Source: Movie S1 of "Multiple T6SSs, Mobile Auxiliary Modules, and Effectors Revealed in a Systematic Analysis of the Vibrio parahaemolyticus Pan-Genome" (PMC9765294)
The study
The authors survey V. parahaemolyticus genomes for type VI secretion systems, which inject effector proteins into neighbouring cells, and for the genes that travel with them. They then test one candidate effector, a protein from strain CFSAN018764 containing DUF4225, a domain of unknown function.

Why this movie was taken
To look at single cells while the candidate is made and sent to the periplasm. E. coli MG1655 carry an arabinose-inducible plasmid, either empty (left panel, control) or encoding DUF4225 fused to a PelB signal peptide for periplasmic export (right panel). Cells sit on LB agarose pads with 0.2% arabinose (inducer) at 37°C. Each panel merges phase contrast (grey), wheat germ agglutinin-Alexa Fluor 488 (green, added before imaging to show the cell wall) and propidium iodide (red, a DNA dye in the pad that does not cross intact membranes). Methods: one image every 5 min for 4 h, consistent with the 49 frames. No clock or scale bar is visible in the frames supplied.

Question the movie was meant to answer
Does periplasmic expression of the DUF4225 protein change the growth, shape or membrane integrity of E. coli compared with the empty plasmid, and if so, how and when?

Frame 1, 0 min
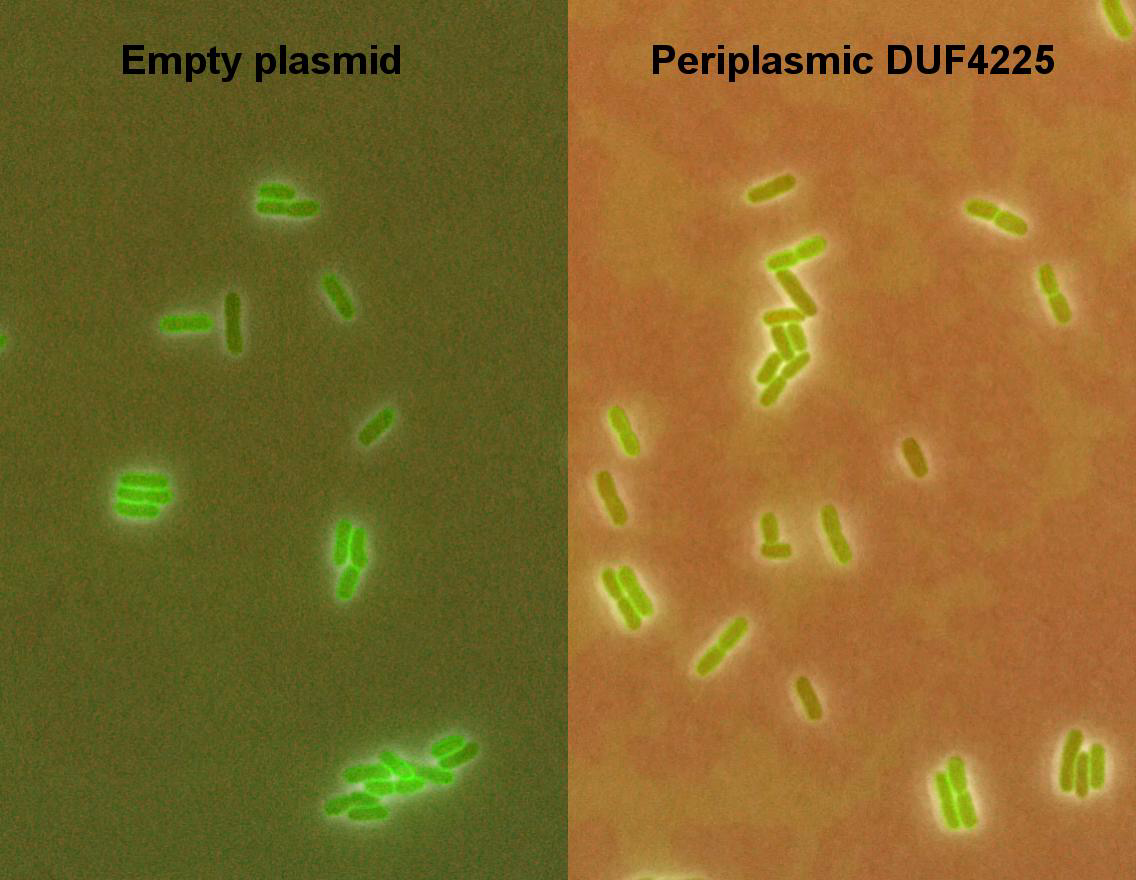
Each E. coli rod is a pressurised cell whose shape is held by a thin peptidoglycan sacculus in the periplasm, between the inner and outer membranes. To grow, the cell must keep cutting and inserting wall material along its sides, then build a septum at midcell to divide, while the inner membrane holds ion gradients and keeps propidium iodide off the DNA. The experiment uses arabinose to switch on DUF4225, with the PelB signal directing it through the Sec pathway into this compartment. A toxin acting there could attack the wall, the inner membrane or the division machinery, which would probably show as rounding or lysis, dye entry, or filamentation, respectively.

At the start the two strains look equally healthy. Both are short, straight rods, alone or in small groups, and several DUF4225 cells are pinched at midcell or lie end to end as newly divided pairs, so division was under way before any visible toxicity. No cell stands out with propidium iodide; the higher signal across the DUF4225 panel lies in the pad, so it does not report cell death. Wheat germ agglutinin labels cells unevenly in both strains. It was added to show the wall, but in MG1655 fluorescent WGA binds N-acetylglucosamine on lipopolysaccharide rather than peptidoglycan [PMC11898776], so on intact cells it mainly reports the outer membrane.

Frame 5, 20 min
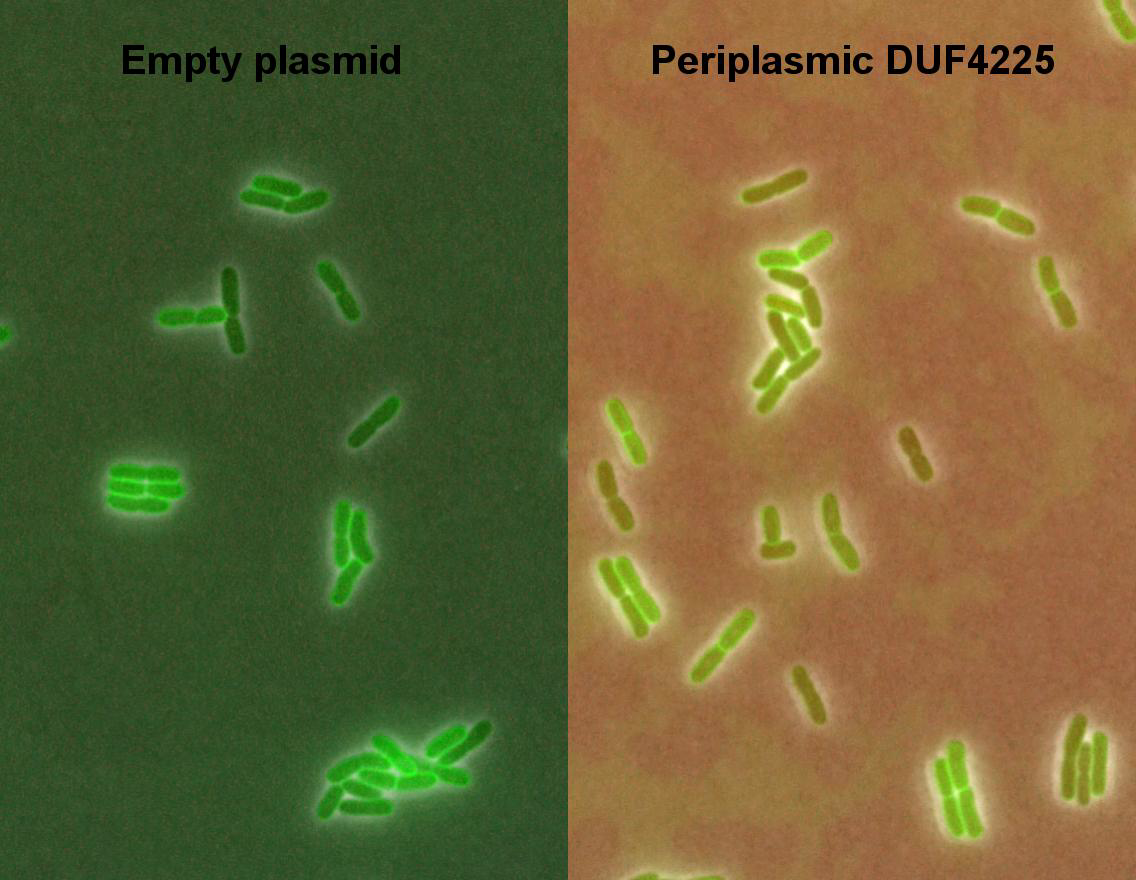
Both strains are still building wall and dividing, so the DUF4225 protein has not yet visibly disturbed the envelope. Isolated rods lengthen by roughly a third or more in 20 min while keeping their width, showing that side-wall synthesis and turgor remain in balance. Septation continues too: in the control, an upright rod splits into two daughters and the stacked group gains septa. In the DUF4225 strain, a rod in the central chain separates into two angled daughters, and several lone rods pinch at midcell. Some DUF4225 pairs lengthen less, but the spread between cells is too wide to call this inhibition.

No cell swells, lyses or stands out with propidium iodide, arguing against rapid lysis or gross membrane rupture. Arabinose induction, translation and Sec export take time, so the protein is probably still accumulating; harm may need a threshold dose or further growth. The falling pad signal, strongest in the control, does not report cell physiology.

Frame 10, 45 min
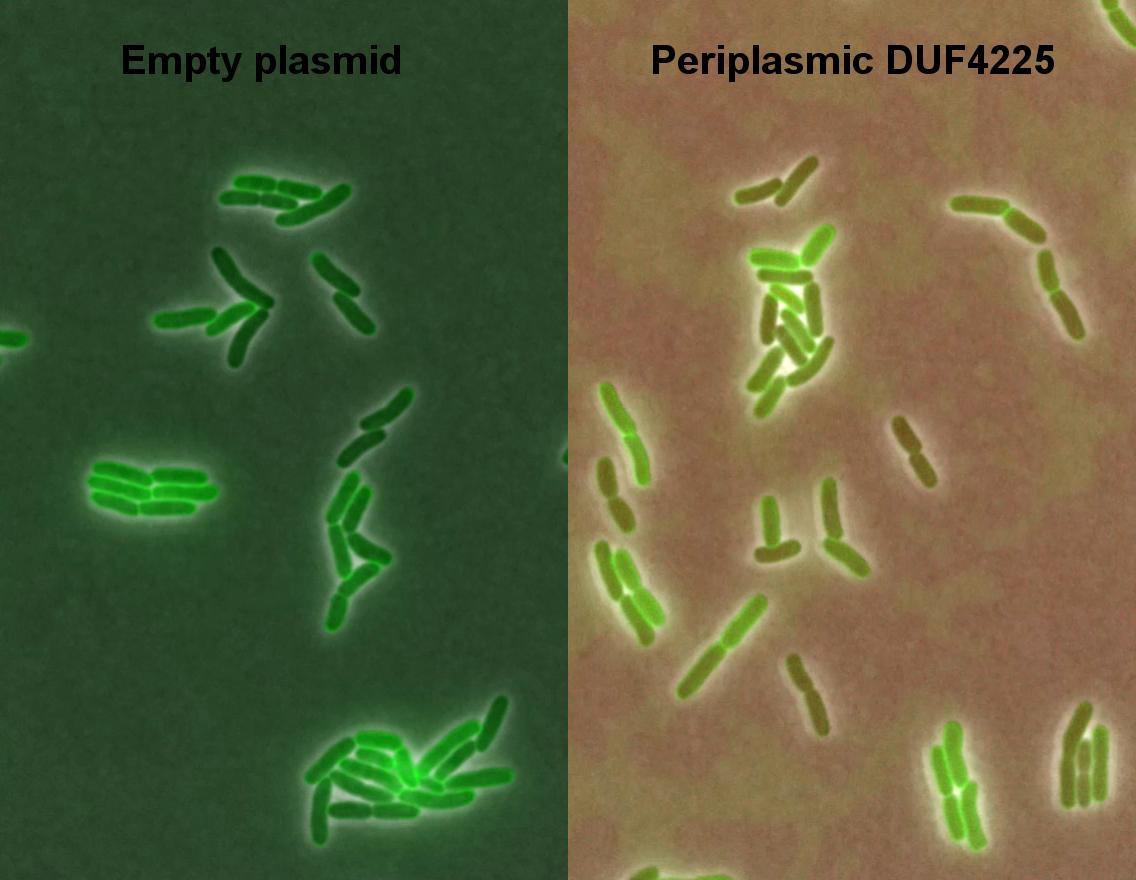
The DUF4225 strain is still growing and dividing, but the first sign of a growth deficit is emerging. In the control, the stacked cells lengthen by roughly 70% in 25 min and isolated pairs by about 40–50%. Their daughters separate, pivot and slide past one another as elongation pushes neighbours apart. DUF4225 cells are more variable: some families match the control, several gain only 20–40%, and one pair at the left edge lengthens by less than 10%. The central cluster rearranges but spreads little.

Division still works, as the uppermost DUF4225 rod splits into two angled daughters and other pairs deepen their constrictions. Most rods keep a normal width, but both daughters of the slow left-edge pair broaden by about a tenth, so in that family side-wall elongation is already faltering while volume still rises. No cell lyses or stands out with propidium iodide, which argues against a grossly leaky inner membrane or a division block so far. Accumulating protein may be draining energy or slowing envelope growth unevenly, perhaps because expression varies between cells; export burden or strain differences could do the same.

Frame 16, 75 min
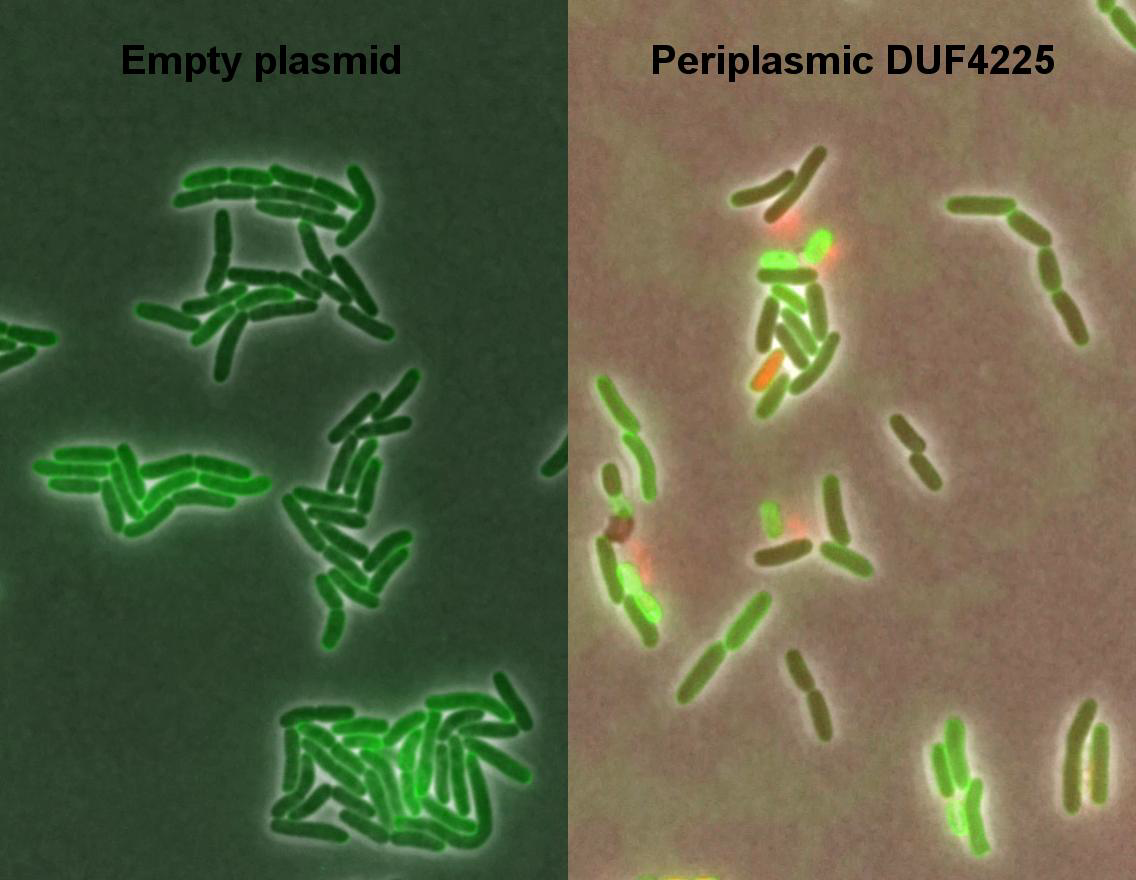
Periplasmic DUF4225 now causes abrupt, cell-by-cell lysis and near-arrest of growth in most cells, while every visible control family keeps elongating and dividing. The first losses come at 50–55 min, when a rod cut off by the lower image edge and then the pinched middle rod of the lower-right triplet fade from phase contrast. By 60 min, the broadened lower daughter of the slow left-edge pair has become a round, phase-dense body beside a lectin-labelled remnant. The body itself carries almost no lectin, so its cytoplasm has probably slipped out of the outer membrane and wall, leaving both behind. More rods collapse by 65 and 75 min into pale, lectin-labelled ghosts, several with propidium iodide clouds outside: DNA has spilled out. Some ghosts label more strongly than the living cell did; because WGA binds lipopolysaccharide in MG1655 [PMC11898776], this may be outer membrane gathered on a shrinking shell rather than exposed peptidoglycan.

Expelled DNA and a rounded body suggest that the wall gives way locally and turgor drives contents out. One rod in the central cluster instead fills with propidium iodide and keeps its shape, so membrane leakage can occur without gross wall loss. The primary target therefore remains unresolved. Many surviving rods gain under 10% in 30 min, though a rod of the uppermost pair and the curved left-edge rod still gain about a quarter, which fits uneven toxin dose or sensitivity.

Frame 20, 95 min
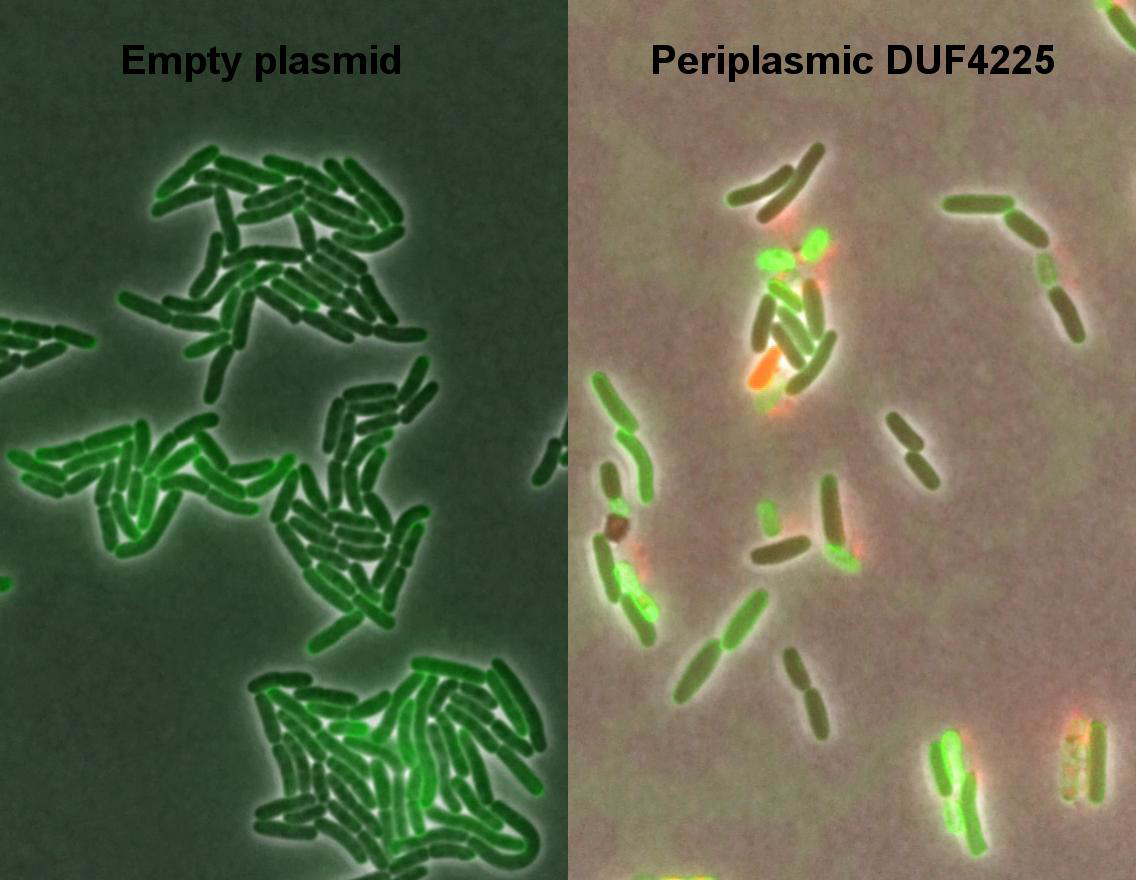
DUF4225 cells have now almost stopped growing, and individual cells keep lysing from this arrested state. Surviving rods, including the uppermost pair that was still growing earlier, gain almost no length in 20 min. Over the same period, control families elongate, form many new septa and push into one another.

At least six more DUF4225 cells collapse at scattered times between 80 and 95 min, most with propidium iodide clouds outside, consistent with DNA release. Each loses phase density within one 5-min interval without visible swelling or filamentation beforehand. Several ghosts shorten but stay elongated, as the long rod of the lower-right pair does, so the sacculus has probably relaxed as turgor fell rather than dissolved.

Blocking wall synthesis usually kills growing cells, so lysis without elongation suggests more direct damage. Membrane depolarisation could explain both the arrest and, through deregulated autolysins, a later local wall break; a wall-cutting enzyme remains possible. The dye-filled rod still keeps its shape, which favours membrane damage in that cell.

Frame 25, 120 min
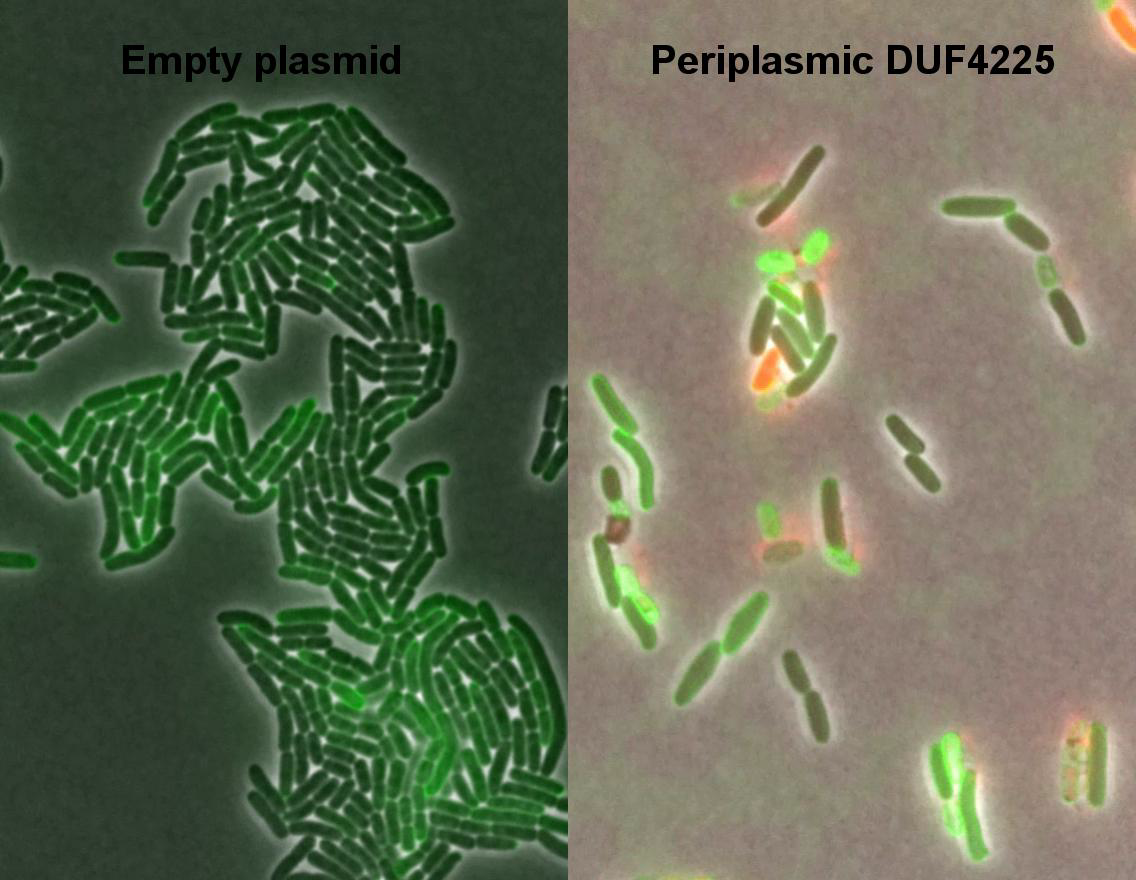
Death in the DUF4225 strain has slowed, leaving a mostly arrested population that breaks down one cell at a time. Only two more visible rods lyse: the left member of the uppermost pair by 100 min and a horizontal rod beside an older ghost by 105 min. Each pales within 5 min with propidium iodide outside it, and the horizontal ghost shortens by about a quarter to a third, as expected when a stretched sacculus loses turgor.

At 120 min the rod in the upper right corner instead fills with propidium iodide and stays rod-shaped. This second case shows that inner-membrane failure without wall rupture is a recurring outcome.

Most survivors stop lengthening but exclude the dye. The lectin-labelled pair in the lower left of the group instead thickens to roughly a quarter to a third above its width at 45 min, with little gain in length, so wall growth there has lost its lengthwise bias. The curved left-edge rod still lengthens by about 12%, and the long rod of the lower cluster by slightly less. Dye exclusion does not rule out ion leaks too small to admit propidium iodide. Lost proton-motive force would halt growth and also hinder Sec export, perhaps limiting further toxin delivery. Alternatively, the most sensitive cells have already died.

Control cells keep dividing, and their colonies merge, so inducer, dyes and pad remain compatible with growth.

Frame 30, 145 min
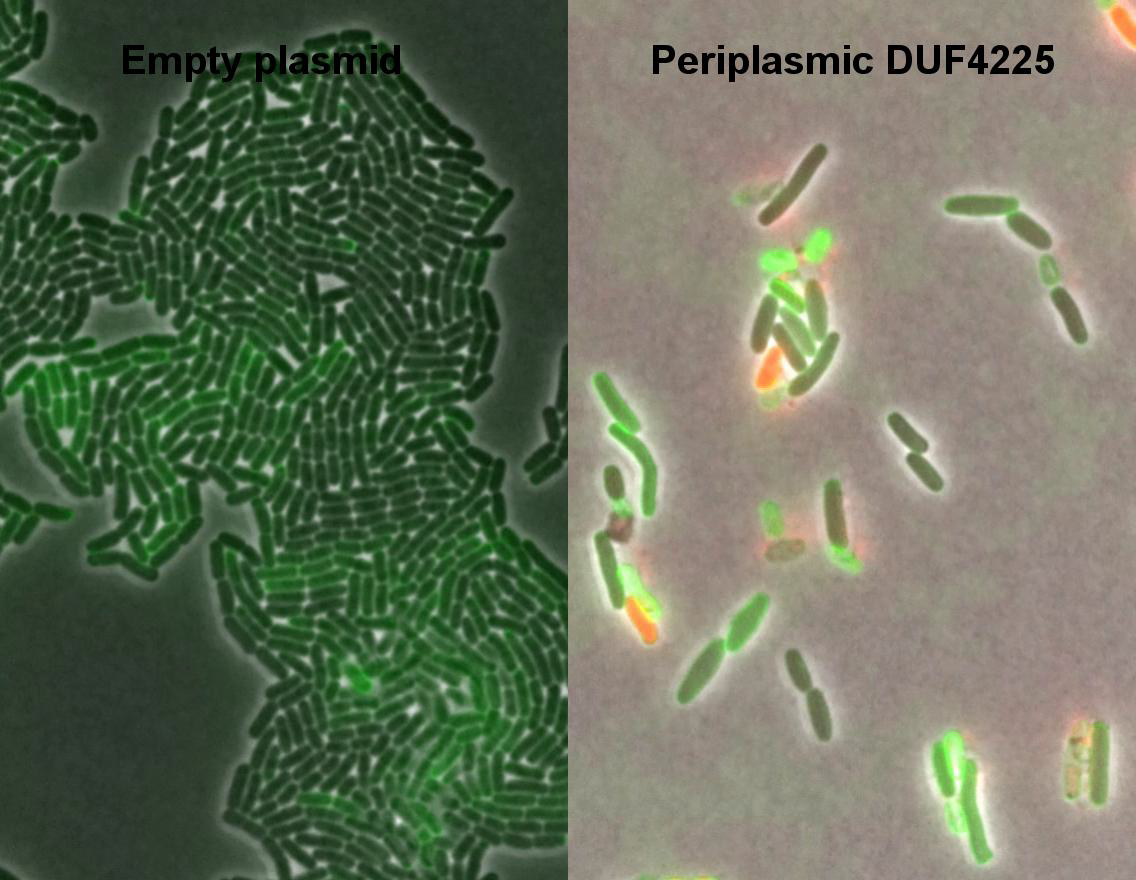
Death in the arrested DUF4225 population has slowed further, and the latest failure is membrane leakage without a burst. No new rod visibly lyses in 25 min. The lower rod beside the bright ghost at the left edge fills with propidium iodide by 140 min and stains more strongly at 145 min, while keeping its rod shape and its DNA. The central dye-filled rod has now held its shape for about 70 min, so its sacculus has not been grossly dissolved.

The two most recent deaths, this rod and the upper-right one, are both of this type, whereas lysis dominated earlier. Late-dying cells may already have lost turgor through slow ion leakage, leaving little pressure to burst the wall. This favours inner-membrane damage, but three cells cannot settle the target. Most other survivors stay the same length, but the curved left-edge rod and the long rod of the lower cluster each lengthen by about 15% without a visible constriction, so a few cells keep enough turgor and wall synthesis to grow while division stalls.

Control colonies fuse into a layer that covers about four-fifths of the field. Lectin signal on their brightest families fades, probably as growth dilutes labelled lipopolysaccharide into new outer membrane.

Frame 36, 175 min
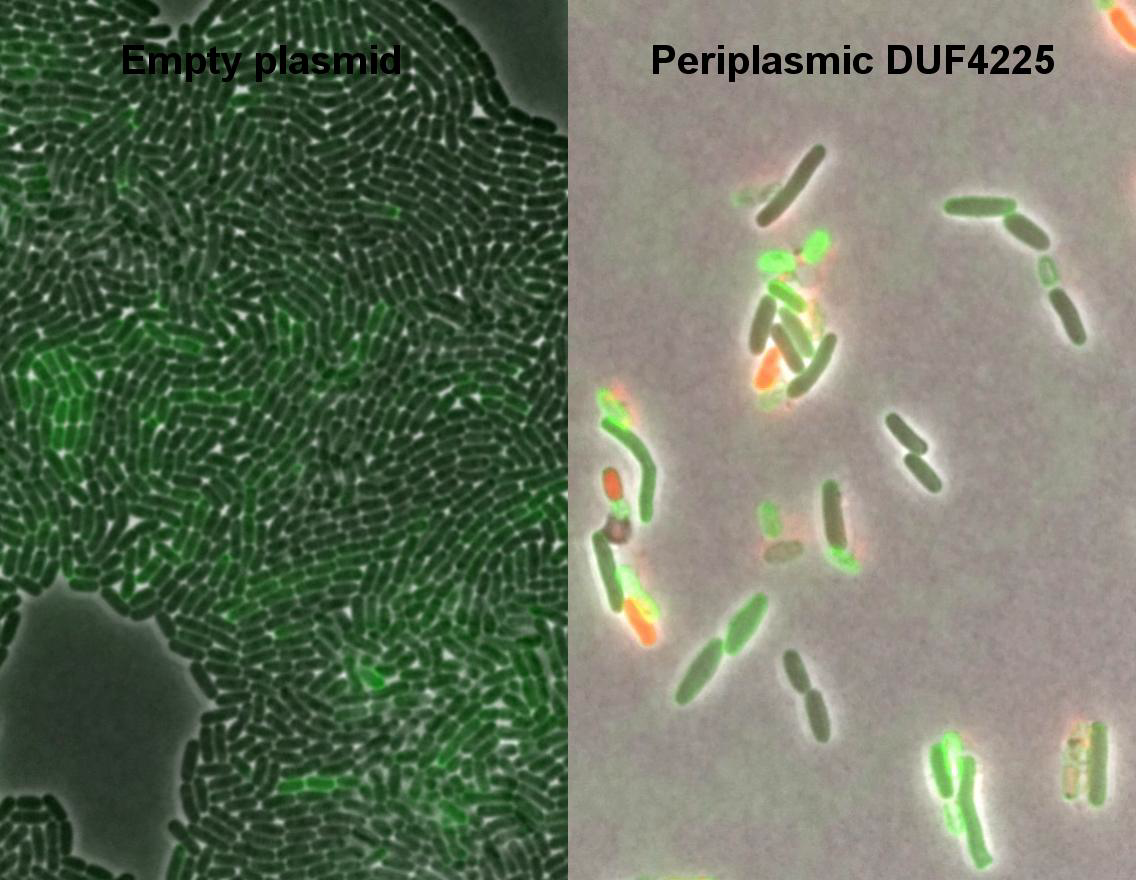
DUF4225 cells are still dying, and both types of failure recur, so late death is not only membrane leakage. The upper rod of the left-edge chain collapses by 155 min into a shortened, lectin-bright remnant with propidium iodide around it. A rod on the right flank of the central cluster lyses by 165 min. These bursts weaken my earlier suggestion that late-dying cells have too little turgor to rupture: at least some keep enough pressure to expel their contents.

At 175 min the short left-edge rod fills with propidium iodide yet stays rod-shaped. It is probably the sister of the cell that became a round body near 60 min, so close kin can fail nearly two hours apart and by different routes. That fits one persistent envelope injury, with chance deciding whether wall or membrane gives way first. Growth is equally uneven: the curved rod touching the collapsed chain member lengthens by about 17% in 30 min, and the long rod of the lower cluster by about 8%, both undivided, while most other survivors stay arrested.

Control cells close most gaps in their layer, and some interior regions blur, probably as crowded cells begin to overlap.

